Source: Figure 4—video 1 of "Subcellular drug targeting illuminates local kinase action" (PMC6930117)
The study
The authors built LoKI, a genetically encoded platform that holds kinase inhibitor drugs at chosen places in the cell. Here a SNAP-tag is fused to the centrosome-targeting PACT domain and an mCherry reporter; SNAP covalently captures chloropyrimidine-linked inhibitors of the mitotic kinases Plk1 and Aurora A. LoKI-on cells have working SNAP; LoKI-off cells cannot capture the drug and serve as the control platform.

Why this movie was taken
It is the vehicle control for the drug-treatment movies. Human U2OS osteosarcoma cells transiently expressing GFP-H2B (histone, marks chromatin; shown in grey) received DMSO only, with no inhibitor. Two panels are stacked: one LoKI-off cell (top) and one LoKI-on cell (bottom), each chosen as an average example. Cells had been treated with thymidine and released before imaging. Widefield time-lapse, 10X objective, one image every 5 min; the printed clock runs from 0 to 60 min. Frames are repeated in the file, with about 13 distinct images. Scale bar 5 µm.

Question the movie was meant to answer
Without any inhibitor, how does progress through mitosis compare between LoKI-off and LoKI-on cells?

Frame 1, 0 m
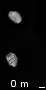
Two U2OS cells are about to divide, and GFP-H2B, built into their nucleosomes, lets us follow the chromosomes through it. At mitotic entry, Cdk1–cyclin B and condensins compact the chromatin and the nuclear envelope breaks down. Spindle microtubules then align the chromosomes, and once the checkpoint is satisfied, the APC/C triggers sister separation. Plk1 and Aurora A act partly at centrosomes, where they drive maturation and bipolar spindle assembly. LoKI uses the PACT domain to dock there and concentrate inhibitor. LoKI-off docks at the centrosome too, as imaging in the same study shows, but its SNAP cannot capture the drug. With only DMSO here, neither cell holds inhibitor, so the pair sets the drug-free baseline and asks whether a working SNAP alone changes mitosis; testing docking itself would need cells without the platform. Thymidine release, which frees cells from an S-phase block, raises the chance of catching this step.

Both cells still hold their chromatin in one compact mass with a nucleus-like outline, and neither has a metaphase plate. The LoKI-on chromatin is broken into dense ridges with darker gaps, which suggests prophase condensation. The LoKI-off chromatin is smoother and oval, so it is probably in late G2 or early prophase, perhaps slightly behind. At 10X, fine texture is a weak guide to stage, and H2B cannot show the envelope, centrosomes or spindle.

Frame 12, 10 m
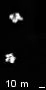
Both cells have entered prometaphase, and their chromosomes are now dense, irregular clumps with dark gaps between them. The smooth nucleus-like outline is lost within a single 5 min interval in each cell: by 5 min in LoKI-on, and between 5 and 10 min in LoKI-off. Such an abrupt switch fits nuclear envelope breakdown, when Cdk1–cyclin B disassembles the lamina and pores and microtubules gain access to the chromosomes, though H2B shows only the result. The GFP-H2B signal brightens as the chromatin draws into a smaller area, most likely from packing of existing histone rather than new synthesis.

The LoKI-off cell showed only faint internal texture at 5 min, supporting the earlier reading that it started slightly behind. That lag of about one frame reflects where each cell started, so it says little about the platform. LoKI-on chromatin rearranges further by 10 min, probably as kinetochores capture microtubules, but neither cell has a plate yet.

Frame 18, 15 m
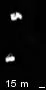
The LoKI-on cell is now congressing its chromosomes: within 5 min most of its scattered clumps have gathered into a short, dense bar, an early metaphase plate seen roughly edge-on. A bar implies that two opposed spindle poles are already working, with kinetochore microtubules and chromokinesins such as Kid moving chromosomes toward the equator. A faint loop of chromatin still projects from one face of the plate, probably one or a few late-aligning chromosomes or long trailing arms. If their kinetochores lack proper attachment, Mad2-containing checkpoint complexes would keep the APC/C off, but H2B cannot show this.

The LoKI-off cell remains in prometaphase. Its separate clumps have merged into a tighter, notched mass, so its chromosomes are gathering but not yet aligned. It still trails by about one frame, matching its later prometaphase entry. So far, a working SNAP without drug has not visibly hindered chromosome alignment in this LoKI-on cell.

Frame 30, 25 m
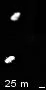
Both cells have now reached metaphase alignment, and neither has begun anaphase. The LoKI-off cell pulls its notched prometaphase mass into a thick bar by 20 min, so it reaches a plate about one frame after LoKI-on, preserving its starting lag. At 25 min its plate is still broader at one end, either from incomplete alignment or an oblique view.

In the LoKI-on cell, the projecting loop is gone by 20 min, so that chromatin probably joined the plate. The plate is notched then and slightly longer and narrower by 25 min, with small spurs on both faces that could be chromosome arms or late-aligning chromosomes.

Both plates also tilt between 20 and 25 min, LoKI-off by roughly 20° and LoKI-on by roughly 12°. The spindles are probably rotating, as cortical dynein pulls on astral microtubules in other cells, though whole-cell rotation could look the same. The undivided plates fit cohesin still holding sisters together while the checkpoint restrains the APC/C or is only just satisfied. The drug-free LoKI-on cell still shows no obvious alignment delay against LoKI-off.

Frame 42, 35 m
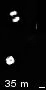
The LoKI-off cell has entered anaphase. It tightens its plate into a narrower, more even bar by 30 min, and by 35 min two chromatin masses lie about 5.5 µm apart, separated roughly at right angles to that plate. The checkpoint has evidently been satisfied: APC/C-Cdc20 would degrade securin and cyclin B, freeing separase to cut cohesin, while shortening kinetochore fibres and spindle elongation pull the sisters apart. A short tail on one mass points toward its sister, probably trailing arms rather than a proven bridge. Envelope loss to anaphase took about 20–30 min.

The LoKI-on cell keeps an edge-on bar at 30 min, now without clear spurs, but by 35 min shows a rosette about 8 by 7 µm with a dim centre. This is probably the plate turned face-on by spindle or whole-cell rotation, its chromosomes ringed around the spindle axis, rather than lost alignment. In the study's drug-treated LoKI-on cells, chromosomes that have not yet separated form discs or rings of similar size, so the shape does not require anaphase. Sister sets already separating along the viewing axis would overlap and look similar, so LoKI-on anaphase timing is uncertain and a delay cannot yet be claimed.

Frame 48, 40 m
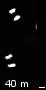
The LoKI-on cell has now clearly separated its sister chromatids. Its rosette is replaced by two compact bars about 7.5 µm apart, with no visible chromatin bridge, so the rosette was probably not lost alignment. If it was a face-on plate, the cell both split its sisters and swung the spindle axis into the image plane within 5 min. That is fast but possible: spindles of human RPE1 cells lengthen by about 2.4 µm per minute early in anaphase (PMC8098747), so the wide gap does not prove that sisters were already parting along the viewing axis at 35 min. Anaphase therefore began about 25–40 min after envelope loss, overlapping the LoKI-off range of 20–30 min. LoKI-on has lost its visible lead, but one cell sampled every 5 min cannot establish a delay.

The LoKI-off cell carries its sisters from about 5.5 to 7 µm apart, and the trailing tail is gone, so its arms probably cleared without a lasting bridge. Spindle elongation probably adds to poleward chromosome movement in both cells; in other human cells, EG5 and PRC1-dependent KIF4A slide the microtubules that drive it (PMC8098747). H2B cannot separate these contributions or show cytokinesis.

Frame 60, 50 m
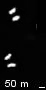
Both cells have finished the fast part of chromosome separation and are probably passing from late anaphase into telophase. From 40 to 50 min their sister masses stay about 6.5–7 µm apart in LoKI-off and about 7.5 µm in LoKI-on, so anaphase movement has largely ended.

The masses also look smoother and slightly larger, but their edges soften at the same time in both cells, so a small focus change could account for this. In other human cells, falling Cdk1 activity and phosphatases of the PP1 and PP2A groups let the separated chromosomes cluster, and dephosphorylated BAF cross-links them into a single mass as the envelope reforms (PMC9576876). That may be happening here, but H2B cannot show an envelope, and the chromatin is still dense, with no clear decondensation.

The sisters in each cell also become less parallel: the angle between them grows from about 17° to 35° in LoKI-on and from about 4° to 14° in LoKI-off. This fits a weakening spindle and daughters turning independently, perhaps as the furrow closes, although cytokinesis is unseen. The two cells now look similar in stage, so having a working but empty SNAP has not visibly blocked mitotic exit.

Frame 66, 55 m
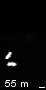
The LoKI-on cell is still in late anaphase or telophase, with daughter chromatin sets that keep turning relative to each other but no longer move apart. Their centres stay about 7.5 µm apart, as they have since 40 min, so spindle elongation has probably ended. One set swings to a steeper angle, and the angle between the two reaches about 50°, as expected if spindle remnants and a closing furrow let each daughter reorient separately. Both sets look lobed again, so the smoother look at 45–50 min was not a lasting change. The other set is also longer and about 15% larger in area although the image is sharp, which could be early chromatin spreading or a changed viewing angle. Both remain dense, so clear decondensation into interphase nuclei has not begun, and cytokinesis is still unseen.

The LoKI-off panel goes completely blank, losing even its faint background. Stable nucleosomal GFP-H2B would not vanish this way within 5 min, so this cell's sequence ended rather than the cell dying or losing chromatin; panels in the study's drug-treated movie likewise go blank about 25 min after sisters first appear apart. The side-by-side comparison therefore stops at 50 min, with both cells past sister separation.

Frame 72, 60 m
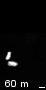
The LoKI-on cell has probably reached telophase, and its daughter chromatin sets may be starting to loosen, one more than the other. The set nearer the panel's lower edge is thicker and no longer uniformly bright, with a dimmer patch at one end, and its area has grown from about 20 µm² at 40 min to 32 µm². That fits GFP-H2B spreading as chromosomes decondense inside a reforming envelope, after Cdk1 substrates are dephosphorylated and nuclear import resumes. Its sister is still a compact rod, but it too has grown, from about 21 to 25 µm². A tilt of the disc-shaped sets could contribute, especially to the larger one, so decondensation is likely but not established.

The rod-shaped set turns further upright, bringing the nearest ends closer while the centres stay about 7.5 µm apart. The daughters are therefore reorienting rather than rejoining; cytokinesis remains unseen.

The LoKI-off panel stays blank, supporting an ended sequence. Without inhibitor, both cells aligned and separated their chromosomes on broadly similar schedules. Both carry the docked platform, so it did not block mitosis in either, and a working SNAP without drug made no obvious difference. Single cells cannot exclude a small delay.

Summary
Dividing cells compact their chromosomes, release them from the nucleus, align them on a bipolar spindle and then separate sisters once the checkpoint permits. GFP-H2B shows the chromosomes directly; spindle, envelope and kinase activity are inferred. At 0 min the LoKI-on chromatin is ridged, suggesting prophase, while the LoKI-off chromatin is smoother. The nucleus-like outline is lost by 5 min in LoKI-on and between 5 and 10 min in LoKI-off, fitting envelope breakdown. LoKI-on forms an early plate by 15 min, with one chromatin loop still outside it; LoKI-off follows by 20 min. LoKI-off sisters have parted by 35 min, when LoKI-on shows a rosette, probably a plate seen face-on. LoKI-on sisters are clearly apart by 40 min. Separation then levels off near 6.5–7 µm in LoKI-off and 7.5 µm in LoKI-on, and the sister sets become less parallel. LoKI-off imaging ends after 50 min. By 60 min LoKI-on is probably in telophase, its chromatin sets enlarging, one more than the other; cytokinesis is unseen.

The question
Without inhibitor, both cells progress from condensation through alignment to sister separation on broadly similar schedules. From outline loss to a plate takes between 5 and 15 min in each (0–20 min frames). From outline loss to anaphase takes 20–30 min in LoKI-off and 25–40 min in LoKI-on (30–40 min frames). LoKI-on loses its one-frame lead, but its rosette hides anaphase onset, so a delay is not shown. Both are shorter than in the study's drug-treated example cells, where the same step takes about 40–50 min (LoKI-off) and 60–70 min (average LoKI-on). The movie answers partly: a working SNAP without drug permits division, as does the inactive version. Because LoKI-off also docks at centrosomes, the pair cannot show whether docking itself slows mitosis. One cell per condition, 5 min sampling and the missing LoKI-off panel at 55–60 min cannot exclude small timing effects or compare late exit.

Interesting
1. The LoKI-on chromosomes go from an edge-on bar (30 min) to a rosette (35 min) to two separated bars (40 min). The spindle probably swung out of the image plane and back, perhaps from altered astral pulling or a rounded cell turning. Rotation is fairly likely, its cause unknown. Plk1 restrains cortical dynein, NuMA and LGN and so influences spindle orientation in human cells (PMC6240335), so rotation matters as a baseline for the drug movies. Three-dimensional imaging of tubulin, centrosomes and the cell cortex in many LoKI-on, LoKI-off and platform-free cells would test whether PACT-docked protein affects it.

2. A faint chromatin loop projects from the LoKI-on plate at 15 min and is gone by 20 min. It could be late-aligning chromosomes or long arms; confidence is low. Kinetochore and Mad2 markers at higher magnification would distinguish them.

3. LoKI-on daughter sets turn steadily from 40 to 60 min, the angle between them growing from about 17° to 70°, and one enlarges by more than half while the other grows by about a fifth. The turning is clear. Early decondensation is likely, but its inequality is only a guess, since tilt could mimic it. Longer three-dimensional imaging with lamin and membrane markers would test envelope reformation and furrow timing.

